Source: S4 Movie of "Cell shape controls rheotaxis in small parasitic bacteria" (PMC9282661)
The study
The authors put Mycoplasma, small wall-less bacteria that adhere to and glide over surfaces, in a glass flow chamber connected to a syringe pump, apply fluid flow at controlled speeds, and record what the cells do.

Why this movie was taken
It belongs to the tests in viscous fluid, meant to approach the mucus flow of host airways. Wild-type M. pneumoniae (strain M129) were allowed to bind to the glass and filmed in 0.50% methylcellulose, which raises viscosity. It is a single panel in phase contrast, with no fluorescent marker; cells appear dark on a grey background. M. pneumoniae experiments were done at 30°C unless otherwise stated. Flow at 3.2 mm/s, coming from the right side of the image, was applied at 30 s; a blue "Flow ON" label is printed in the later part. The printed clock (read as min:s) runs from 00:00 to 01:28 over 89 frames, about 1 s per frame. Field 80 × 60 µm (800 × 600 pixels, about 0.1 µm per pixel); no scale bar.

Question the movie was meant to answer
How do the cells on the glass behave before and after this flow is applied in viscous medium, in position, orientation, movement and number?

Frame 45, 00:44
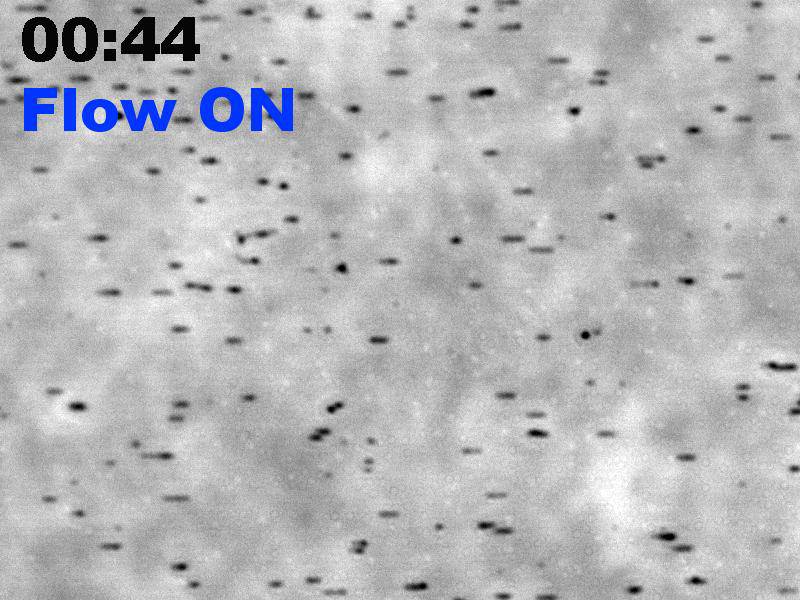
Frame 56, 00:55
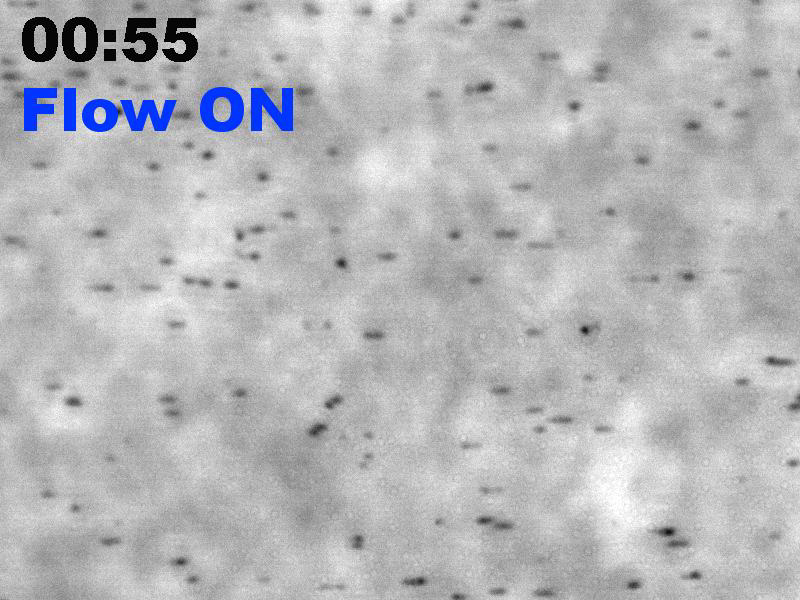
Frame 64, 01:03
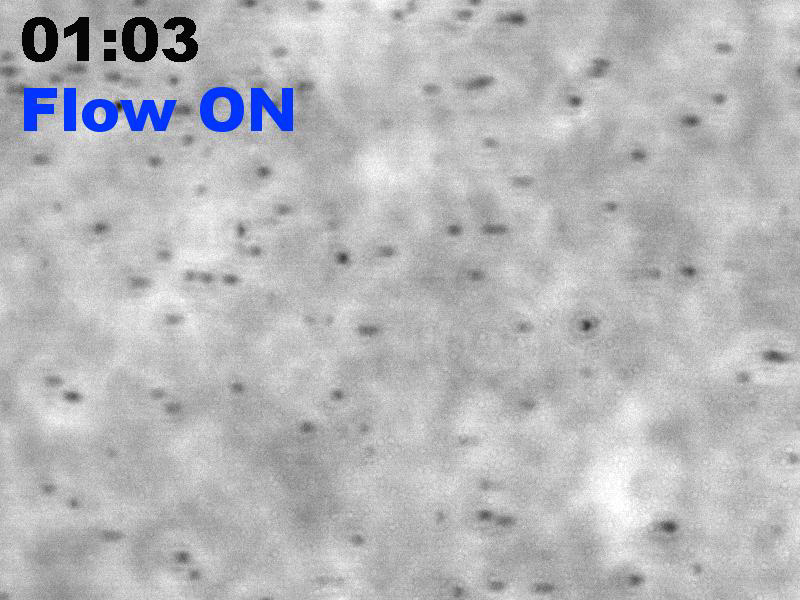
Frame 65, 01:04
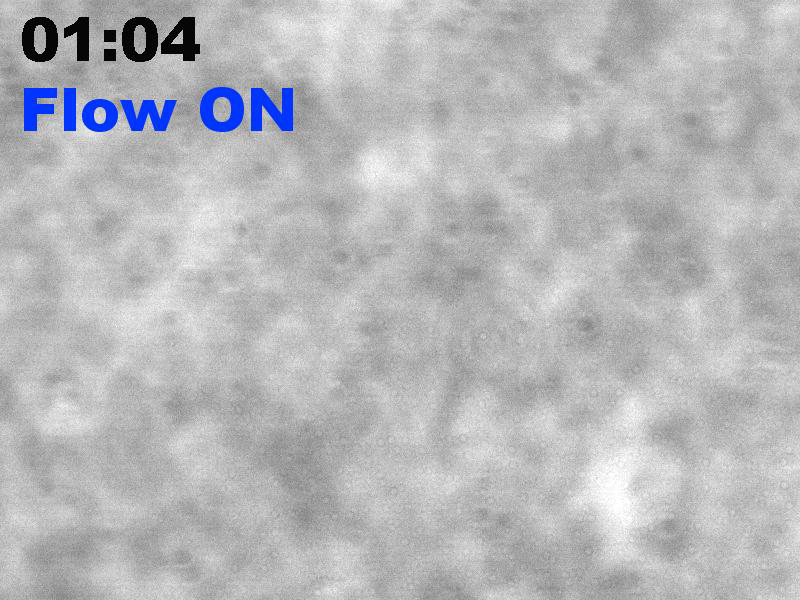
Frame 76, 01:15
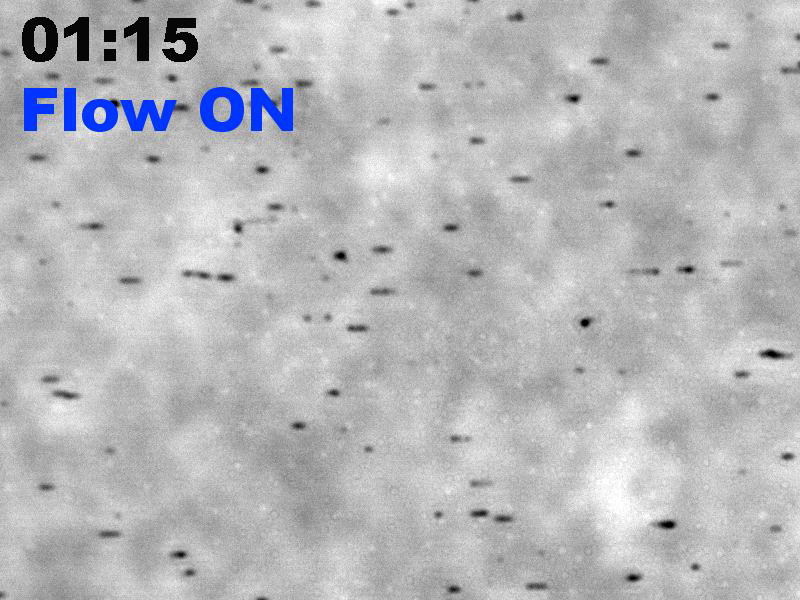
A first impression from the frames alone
Downstream slip, often speeding up late, precedes release in several neighbouring rods. Frames: the rod downstream of the three-cell row creeps downstream from about 00:44. By eye it covers some 4–5 µm before vanishing by 01:25, several body lengths, with faster steps after 01:17. Its neighbour shifts by about 1.5–2 µm, mostly just before it is lost at about 01:02. The rod below the row slips in its last seconds before 01:15. The upper-left rod slips slightly before 01:20, and the one below right slips shortly before 00:55. Compact cells nearby keep their place along the flow. The notes recorded only the last 1.5 µm for the first rod. Inference: loss may be progressive, with fewer bonds giving faster slip and then release, so slip speed could predict which cell leaves. Alternatively, the long creep could be motor-driven travel downstream by a cell gripping the other way round; its average is below free gliding speed.

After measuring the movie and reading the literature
Bacteria slip downstream, faster and faster, before release
In one film of thick flowing fluid, most Mycoplasma pneumoniae cells about to be washed off the glass first slid downstream and sped up over several seconds (36 of 43 cells followed long enough), so how fast a cell was sliding told which cells would probably go next.

What cannot be tested comes first. These phase-contrast files show neither the adhesive bonds nor which pole grips the glass, and no second movie has mass release of M. pneumoniae. The mechanism, and repetition, therefore stay open.

What is seen is clear. After flow at 3.2 mm/s in 0.5% methylcellulose, 54 of 101 cells followed from refocusing were lost. The five rods named by the first reader all slid downstream, by 1.2 to 5.1 µm (kymograph), while glass specks moved about 0.1 µm along the flow. It is not local: 46 of 54 lost cells moved more than 0.3 µm downstream, against 25 of 47 retained, and none of 101 went upstream. Median slip rose from 0.03 µm/s some 15 s before loss to 0.18 in the last two seconds. Speeding up was seen in 36 of 43 lost cells with enough record, and in 38 of 43 they outpaced cells matched for earlier slip rate.

Looking forward, 3 of 235 cell-windows with almost no slip ended in loss within about five seconds, against 20 of 43 above 0.10 µm/s. The ranking (AUC 0.84, 0.77-0.89 resampling cells) survives leaving out the five discovery cells (0.83), and also measuring slip three seconds earlier (0.79).

Evidence against a strict rule: 8 of 54 left with little slip, 7 of 43 did not speed up, 10 of 47 survivors slipped fast for a while and held, and 4 of 37 checked losses were not clearly empty.

The best reading is passive slip of a failing attachment. A cell's earlier slip added nothing once its recent slip was known, which favours a change in the cell over fixed weakness; that the change is fewer bonds is inference. Motor travel with reversed grip is not excluded for slow creep: 17 of 54 lost cells never stepped faster than the pre-flow gliding range. But no cell here went upstream, while many did in S1 to S3.

Other movies: verified losses fit in 2/2, 2/2, 1/2 and, for M. penetrans, 9/13, too few to count as repetition.

The source names dragging and detachment as separate classes (Figs 2C, 3B) and, in what I read, does not link them. The nearest opened paper, on M. mobile under tweezers, shows stepwise detachment. New here is the order in time and the ranking by slip speed, in one movie of one strain.

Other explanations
1. Drift or focus: specks and marks do not share it; holds in clear late frames, 14/15. About 2%.
2. Tracking artefact (gate 11 px per step): 33/37 places empty, 0/31 reappear, AUC 0.79 with slip taken 3 s earlier. About 3% as the main cause.
3. Motor travel downstream by a cell gripping the other way round: pre-flow gliding median 0.07, 95th percentile 0.19 µm/s. 37/54 lost cells have a step above that, but 17/54 never do, and only 16/54 average above it over the last 4 s. So speed alone does not exclude a motor for the slow creep. No upstream travel in 101 cells, whereas S1-S3 show many upstream gliders (99/175, 36/74, 101/148), argues that the motors are overpowered here. Pole orientation unresolved. About 10%.
4. Fixed differences between cells only: size is equal (length 20 and 19 px); the recent-versus-earlier test and rate matching speak against it. About 10% as the whole story; it surely contributes.
5. Collision: 7/54 lost cells ended within 2.2 µm upstream of another cell, including the third cell of the row. Minor.
6. Unrecorded variation in flow: not measurable; comparisons within the same seconds protect the ranking, not the timing of each burst.

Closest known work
Nearest: PMC4937208 (opened, passages): starved M. mobile pulled by optical tweezers detaches step by step, later forces smaller than the first. Same: partial release before full release. Differs: other species, bead load, no flow, no slip speed as predictor.
PMC9282661 (source, opened): same movie; names dragging and detachment as separate fates. What is left as new: they are often successive in the same cell, with acceleration, and slip speed ranks which cells go.
PMC8498583 (opened, passages): M. pneumoniae with free sialyllactose creeps and detaches in a trap; that creep is its own forward pull.
PMC7013535 (opened, passages): model of rolling adhesion with an upper shear threshold for detachment; generic bond physics.
PMC11592243 (opened, passages): Dictyostelium under shear stop, round up, then detach - a different forerunner.
PMC5491521, PMC11984735: search results only, not opened.

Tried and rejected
Rejected: drift, defocus, last-frame linking error; the idea that it is local to the left part (right half AUC 0.82); the five discovery cells driving the statistics (AUC 0.83 without them); size and position as predictors. Inconclusive: pole orientation from skew, since fixed objects had the same sign. Negative or discarded: first comparison in other movies used a cell-based zero and unverified track ends, gave no effect in S1 (0.23 in the fastest quarter) and weak in S2 (0.37), and its last line crashed; replaced by a check, where only 2, 2, 2 and 13 losses remain and 4/13 in S8 and 1/2 in S1 do not fit. In a check the 8 s and 12 s percentiles are NaN and the anchor at frame 81 mislabels retained cells; neither was used.

